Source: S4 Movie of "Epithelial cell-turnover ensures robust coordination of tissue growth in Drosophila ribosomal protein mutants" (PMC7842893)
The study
Minute (M/+) flies are heterozygous for a ribosomal protein gene and have a prolonged larval period. The authors study cell proliferation, cell death and signalling in their wing imaginal discs, and how these relate to wing shape.

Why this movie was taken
It is one of three movies of wing disc eversion in culture (wild-type; RpS3/+; RpS3/+ with the caspase inhibitor p35 expressed by nub-Gal4). This one is RpS3/+ without p35 (FRT82B, Ubi-GFP, RpS3Plac92/+). Three discs are in one field. Grey signal is GFP from the Ubi-GFP transgene, which marks the tissue and is not an activity reporter. The caption says discs came from larvae; the Methods say white pupae were dissected for eversion imaging. Culture was in M3 medium with 2% FBS and 0.5% methyl-cellulose. Leica SP8 confocal, about 10 min between frames; the printed clock runs from 0 to about 26 h 9 min. No scale bar.

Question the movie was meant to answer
How does the shape of RpS3/+ wing discs change over time in culture?

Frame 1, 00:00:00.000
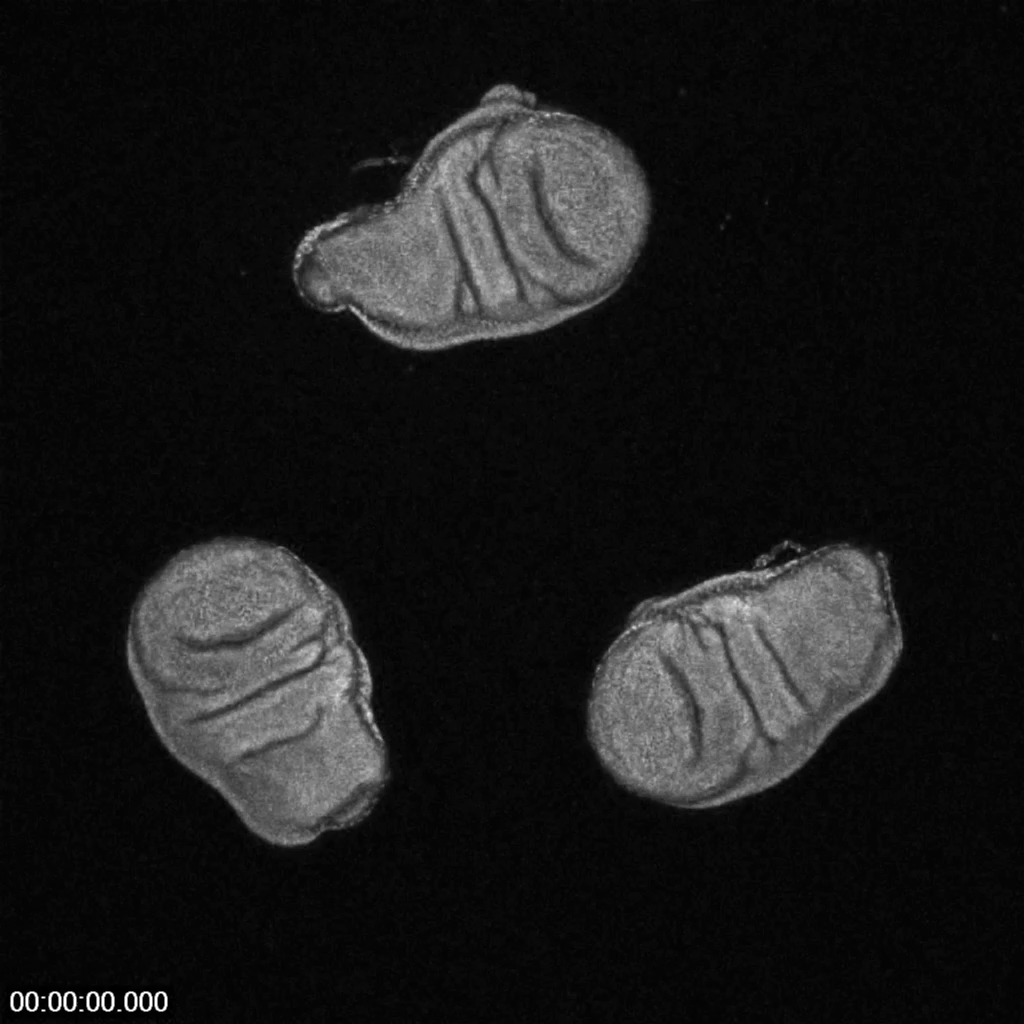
Each of these three RpS3/+ wing discs is still an uneverted epithelial sac. It has a rounded pouch that will make the wing blade, a folded hinge next to it, and a broader, smoother notum that will make the dorsal thorax. The Ubi-GFP marks living tissue throughout, so the dark lines are probably the clefts where the columnar epithelium folds inward. Several run roughly parallel across the hinge, and one curved cleft bounds the pouch. A thin peripodial epithelium, known to cover the apical side, is not clearly resolved here; the rim around each disc may include its margin.

In normal development, the ecdysone pulse at pupariation triggers eversion. Columnar cells change shape, basal matrix is remodelled, the pouch turns from a dome into a sharply folded bilayer along the dorsoventral boundary, and the peripodial layer ruptures and is cleared (PMC11637009).

RpS3/+ cells carry one working copy of a ribosomal protein gene, and Rp/+ tissue is known to have raised cell death (PMC8675655). Comparing this movie with wild-type and p35 discs asks whether that death alters how the wing takes shape. At time zero, all three discs show largely continuous outlines and similar folds, so they are probably close in stage. The pouch is seen face-on, so its depth, and whether it has already begun to bend, cannot be read from this view.

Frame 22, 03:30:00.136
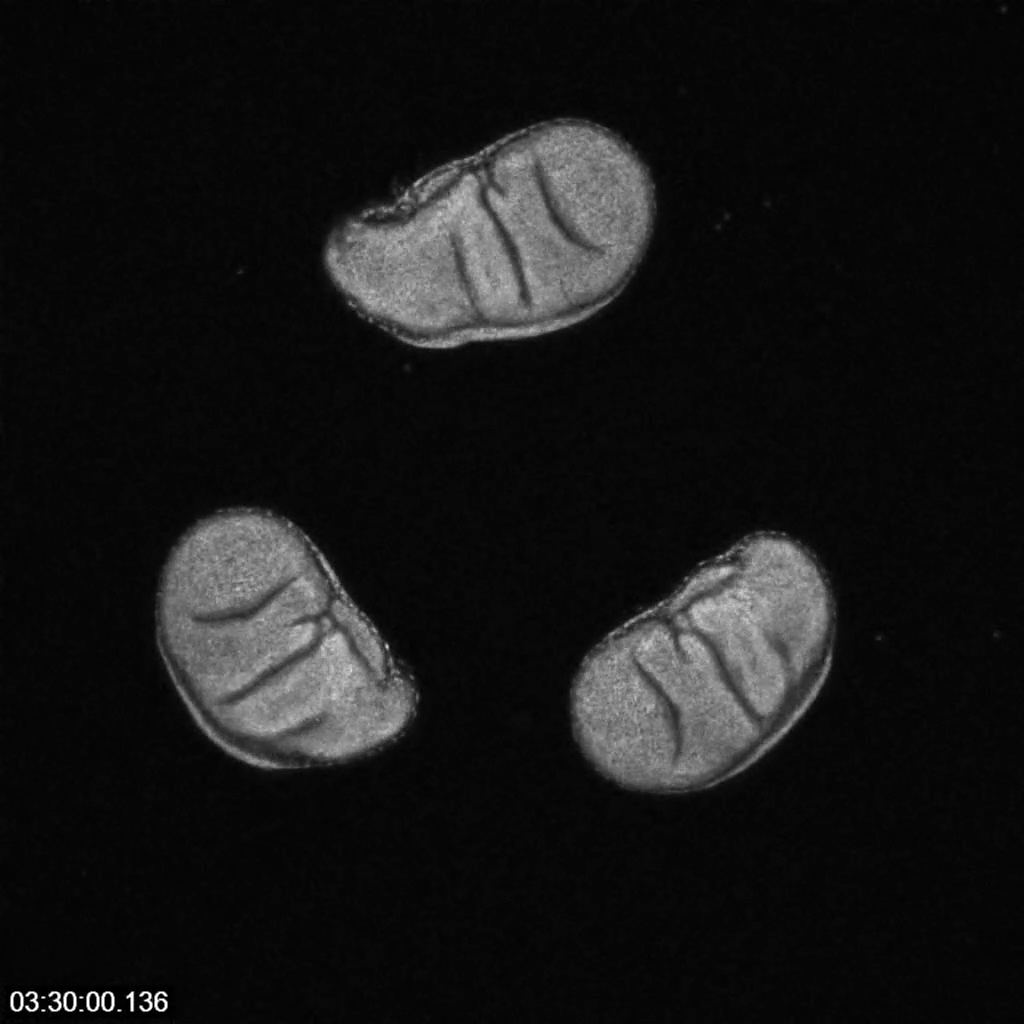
The discs are compacting and starting to curl, but none has everted. Over these 3.5 hours each disc loses about 14 to 19 per cent of its outlined area and 7 to 13 per cent of its length, the lower-right disc most. The notum shortens and draws toward one lateral side, so that flank straightens into a shallow notch beside the converging hinge folds. The lower-left disc does most of its shortening in the first hour, about 6 per cent, then mainly swings its notum sideways; the upper disc keeps its narrow notal tip throughout. Along the straightening side of the lower-left disc, a cleft lengthens between the margin and the columnar tissue, so that flank is folding.

Uneven contraction is a likely cause, perhaps from the peripodial layer and margin pulling on the columnar sheet, as peripodial contraction is known to help clear that layer (PMC6035286). Release from larval attachments could also let the disc recoil, and some apparent shortening may be notum curling out of focus.

The pouch stays rounded in outline and its bounding cleft persists. Dorsoventral bending would run in depth, so it could have begun without showing in this face-on view. Nothing here identifies dying cells.

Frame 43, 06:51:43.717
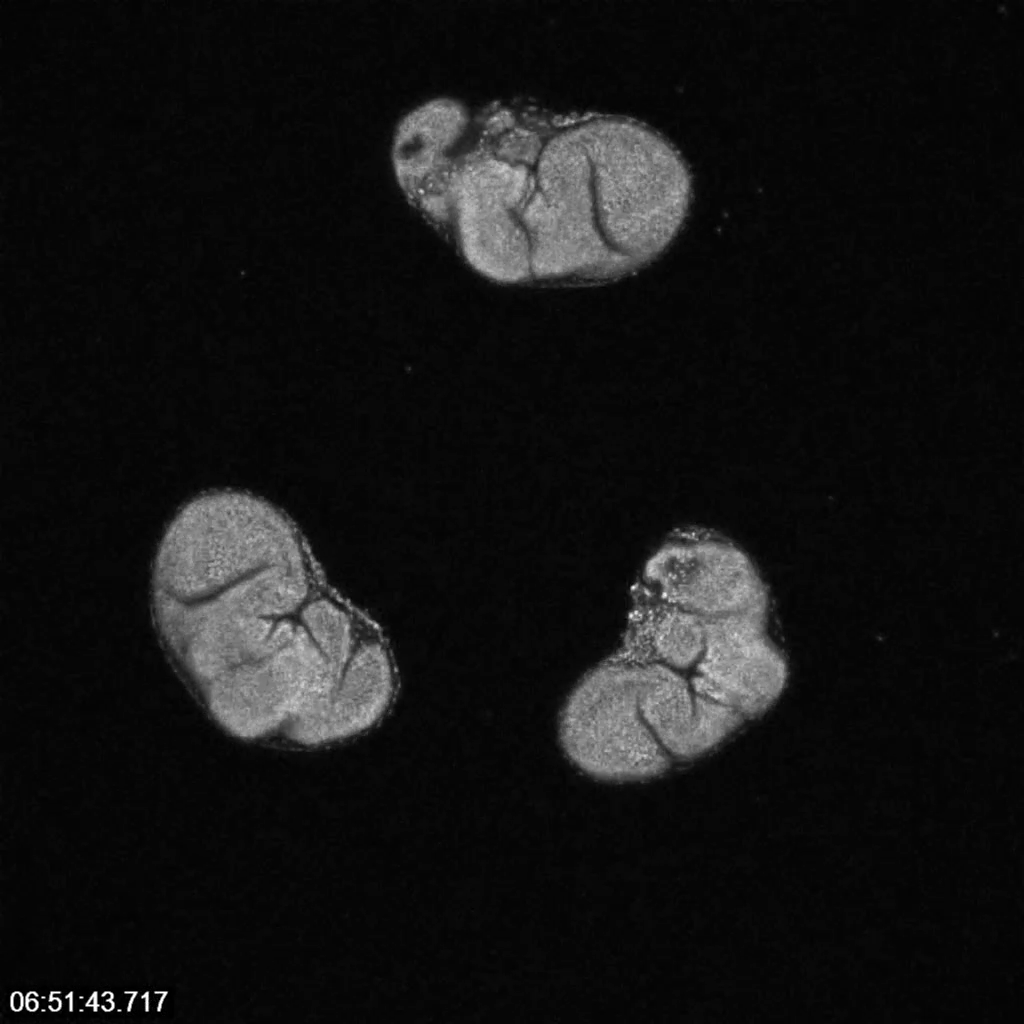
The discs pass from gentle curling into strong folding, probably as the peripodial layer contracts and begins to withdraw. The lower-right disc bends between about 4 h 20 and 5 h 50, and the upper disc's notum shortens abruptly at about 4 to 5 hours; by 6 h 51 its tip is a separate lobe turned toward the concave side. Over this interval these two discs lose about a fifth of their outlined area. The lower-left disc loses less than a tenth, even lengthens slightly around 6 hours, and notches only late.

Across the hinge, parallel clefts converge into branched furrows, and the epithelium bulges between them. In the two faster discs, the smooth rim on the convex flank thins. In the lower-right disc bright puncta collect in the concavity from about 5 hours. This would fit a covering layer drawn to one side, with crowded peripodial cells there, but the puncta could also be dying cells, debris or adherent blood cells.

Bending that starts some four hours after dissection, and at a different time in each disc, favours active contraction over simple recoil. Each pouch is more sharply set off but still rounded face-on, with its cleft intact, so the wing blade has not visibly emerged.

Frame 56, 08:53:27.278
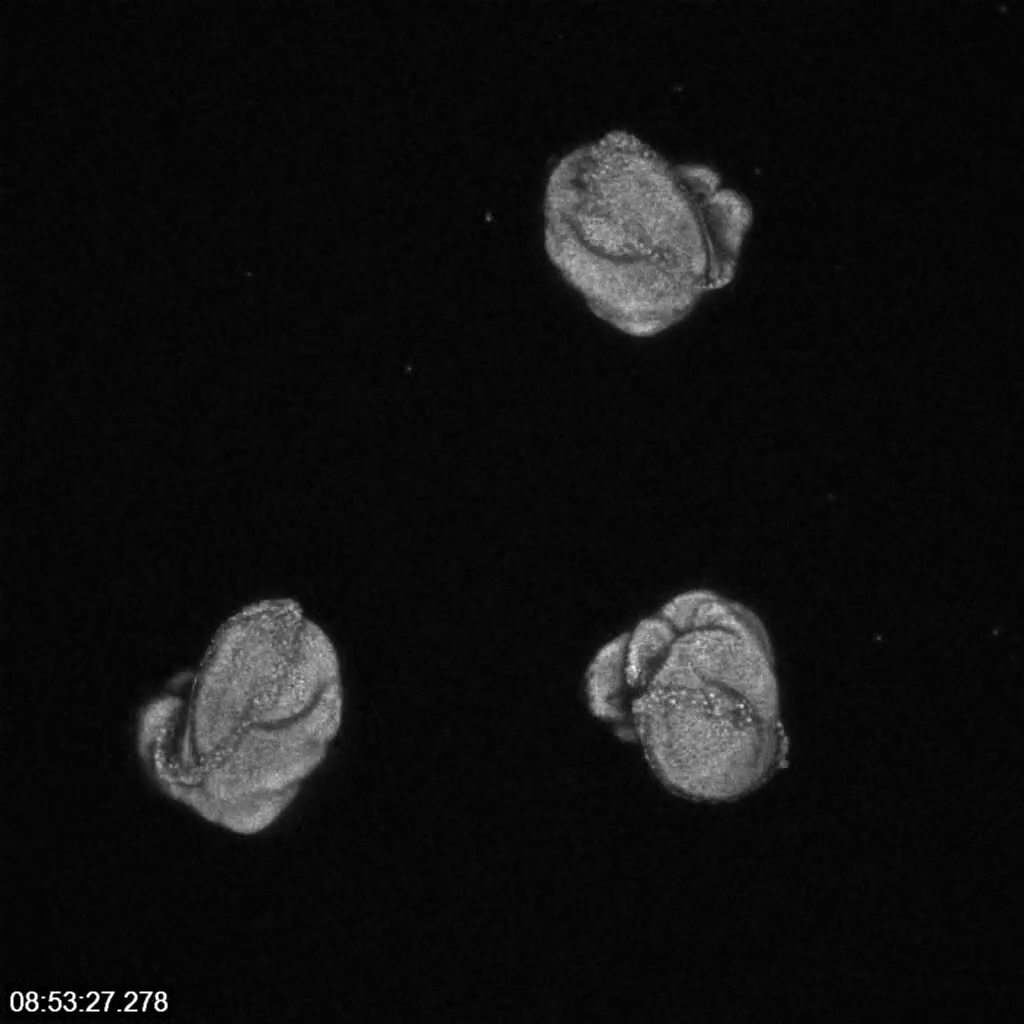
The discs now begin to escape their covering, as the edge of the peripodial sheet probably pulls back off notum and hinge and onto the pouch. Until about 8 h 01 the lower-left disc folds slowly beneath a continuous outer rim; within the next 10 to 20 minutes that rim is gone from its concave flank, and the notum and hinge spring out as separate bare lobes. The lower-right disc straightens over the same period. Its puncta, formerly packed in the concavity, line up by 8 h 01 as a band that then shifts off the hinge and across the pouch. The lower-left disc forms a similar band by about 8 h 40, running out to a ragged tag of membrane on its convex flank.

A band that sweeps from notum toward pouch, with bare epithelium behind it, fits a retreating sheet edge with bunched cells along it, more than scattered dying cells or debris, though dying cells could be among them. Peripodial cells are known to lose junctions and partly change to a mobile state during eversion (PMC7718746).

The pouch remains under the covering, so this is opening rather than full eversion. The upper disc rolls nearly end-on and the lower-left disc turns over, so much of their outline change is a new viewing angle.

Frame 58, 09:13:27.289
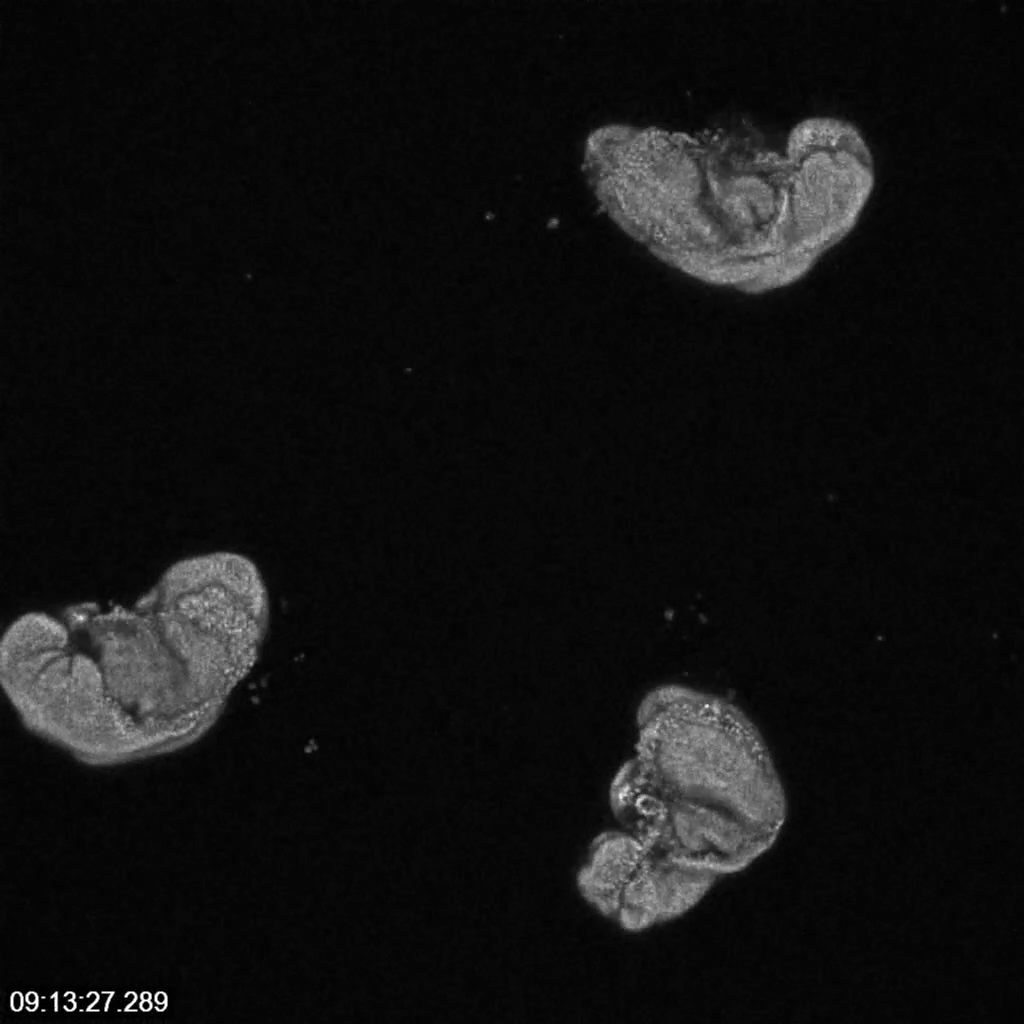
The discs now flip open and the wing starts to slip out of its covering. The lower-left disc goes from a compact body to an open crescent within one 10-minute interval, then changes its outline little; the upper disc takes about 20 minutes. The lower-right disc swings its folded lobes away but is still partway open. This is far too fast for growth or cell division, although rolling adds to the apparent change.

One explanation is that the last tissue holding the folded ends together gives way and the bent epithelium springs back. Another is an inversion of the columnar sheet itself: cultured discs given ecdysone flip from concave to convex within five minutes, and this needs ROCK and matrix proteases (PMC13728232). Ubi-GFP cannot separate the two.

The opened concavity exposes inner, probably hinge, epithelium between the pouch and a furrowed, likely notal, lobe. In the lower-left disc, bright crowded cells cover the pouch lobe at 9 h 03; by 9 h 13 they have drawn back as a cap edge, leaving smooth epithelium bare at the tip. That is the clearest sign yet of the peripodial sheet sliding off the wing. Small GFP-positive bodies lie loose nearby, perhaps shed peripodial cells, dying cells or blood cells. Near-synchrony suggests discs of similar stage, though handling or culture conditions could contribute. A thin blade is not yet evident.

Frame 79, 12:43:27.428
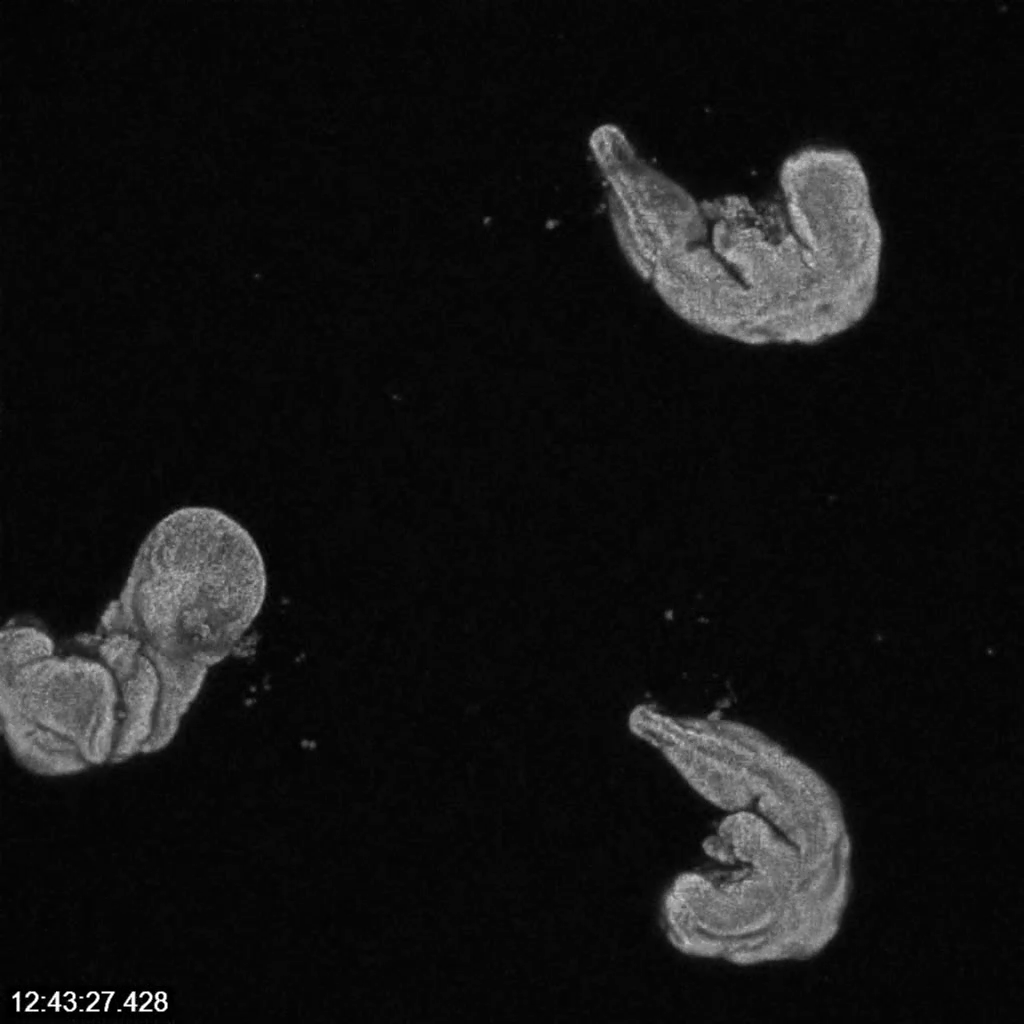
The wing now emerges fully and thins into a blade. In the lower-right disc the bright crowded cells finish clearing off the lobe by about 9 h 55, and the bared pouch tapers into a narrow, blunt-tipped blade with lines along its length, as expected for two layers seen edge-on; the upper disc follows. The lower-left disc's pouch instead forms a broad, rounded paddle, probably the same structure seen face-on, so the contrast need not mean different wing shapes.

In other discs the pouch has already folded along the dorsoventral boundary into a bilayer by 2 hours after puparium formation, before the peripodial layer is removed at about 4 hours (PMC11637009). The two surfaces here may therefore have met before they came into view. What the movie shows is about three hours of slower extension and thinning, probably by cell-shape change and matrix remodelling. Between blade and notum the hinge deepens its folds, and in the lower-left disc narrows to a neck. Part of that disc's notum now lies outside the field.

The punctate material gathers at the blade's base in the concavity and shrinks into a ragged clump, strengthening the case for peripodial withdrawal. Apoptotic cells remain unidentified, and any Minute-specific defect needs the comparison movies.

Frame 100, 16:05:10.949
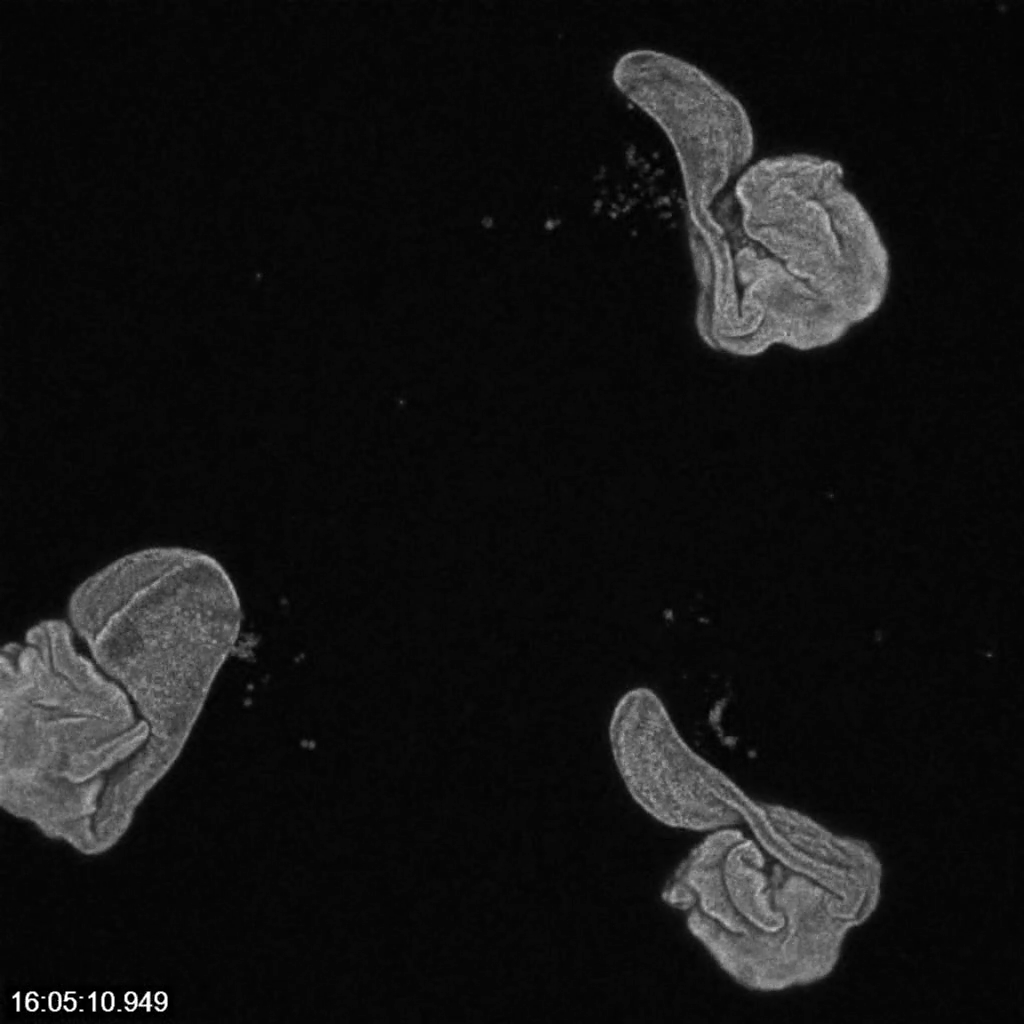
The discs lengthen their blades and draw in the hinge, taking on a recognisable early pupal wing shape. In the upper and lower-right discs, the tapering blade extends and becomes a paddle on a slender hinge, where closely parallel epithelial layers run to a tight bend at the notum. The lower-left blade also elongates. Columnar cells are probably flattening and rearranging as apical and basal matrix is removed, as known in normal wings (PMC6035286); growth need not drive this. Some apparent widening could be blade rotation.

The upper disc does most of this between about 13 h 45 and 14 h 55, then slows, while the lower-right blade is still broadening at 16 h. The notum meanwhile rounds up and wrinkles, closing the concavity. An oblique ridge on the lower-left blade could be a fold or the tilted wing margin.

A cloud of GFP-positive bodies comes into view beside the upper blade as the blade swings away. Nearly all of them lie where the blade had been; they appear one after another at its retreating edge between about 13 h 15 and 14 h 45 and then stay put. A similar arc is bared beside the lower-right blade. Most simply, these were already lying beneath or beside the wings and mark no burst of shedding now. They may be peripodial remnants, dying cells or blood cells; Ubi-GFP cannot distinguish them.

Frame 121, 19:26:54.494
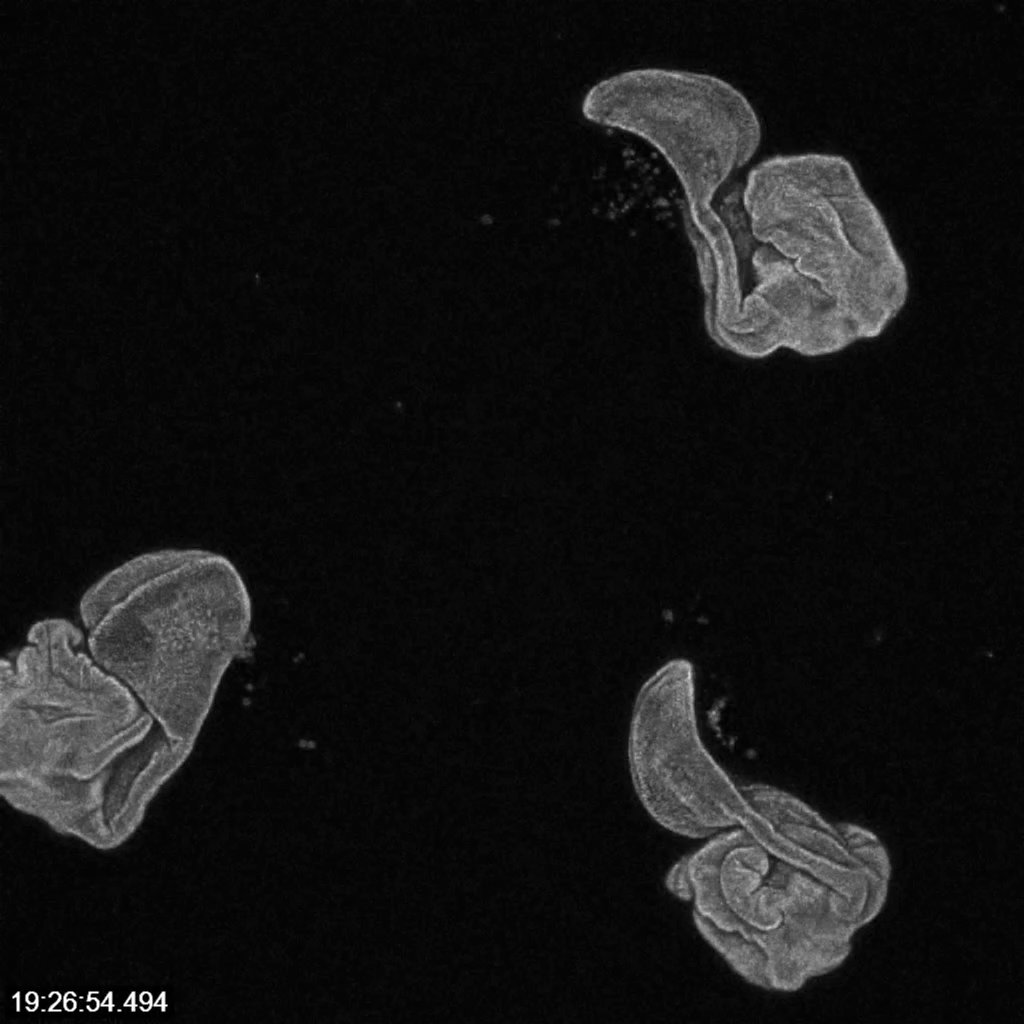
The blades now mainly curve instead of lengthening much further, and the discs approach a stable form. In the upper and lower-right discs the paddle bows into a sickle, its tip swinging away from the notum, while the slender hinge keeps its tight bend. Most of this happens by about 18 h, after which both outlines barely change.

Bowing implies that one side of the blade is longer or less contracted than the other. If these blades are seen edge-on, the mismatch would lie between dorsal and ventral epithelia; if face-on, between anterior and posterior. Tilting could exaggerate it, and without the wild-type movie it cannot be called a Minute effect.

The epithelium looks smoother and its edge sharper, with a fine line inside the lower-right blade's convex border, probably a second layer or the margin. The lower-left blade keeps its shape while a gap opens near its base as the hinge folds separate. The loose bodies scarcely change, so there is no clear sign of a new wave of shedding.

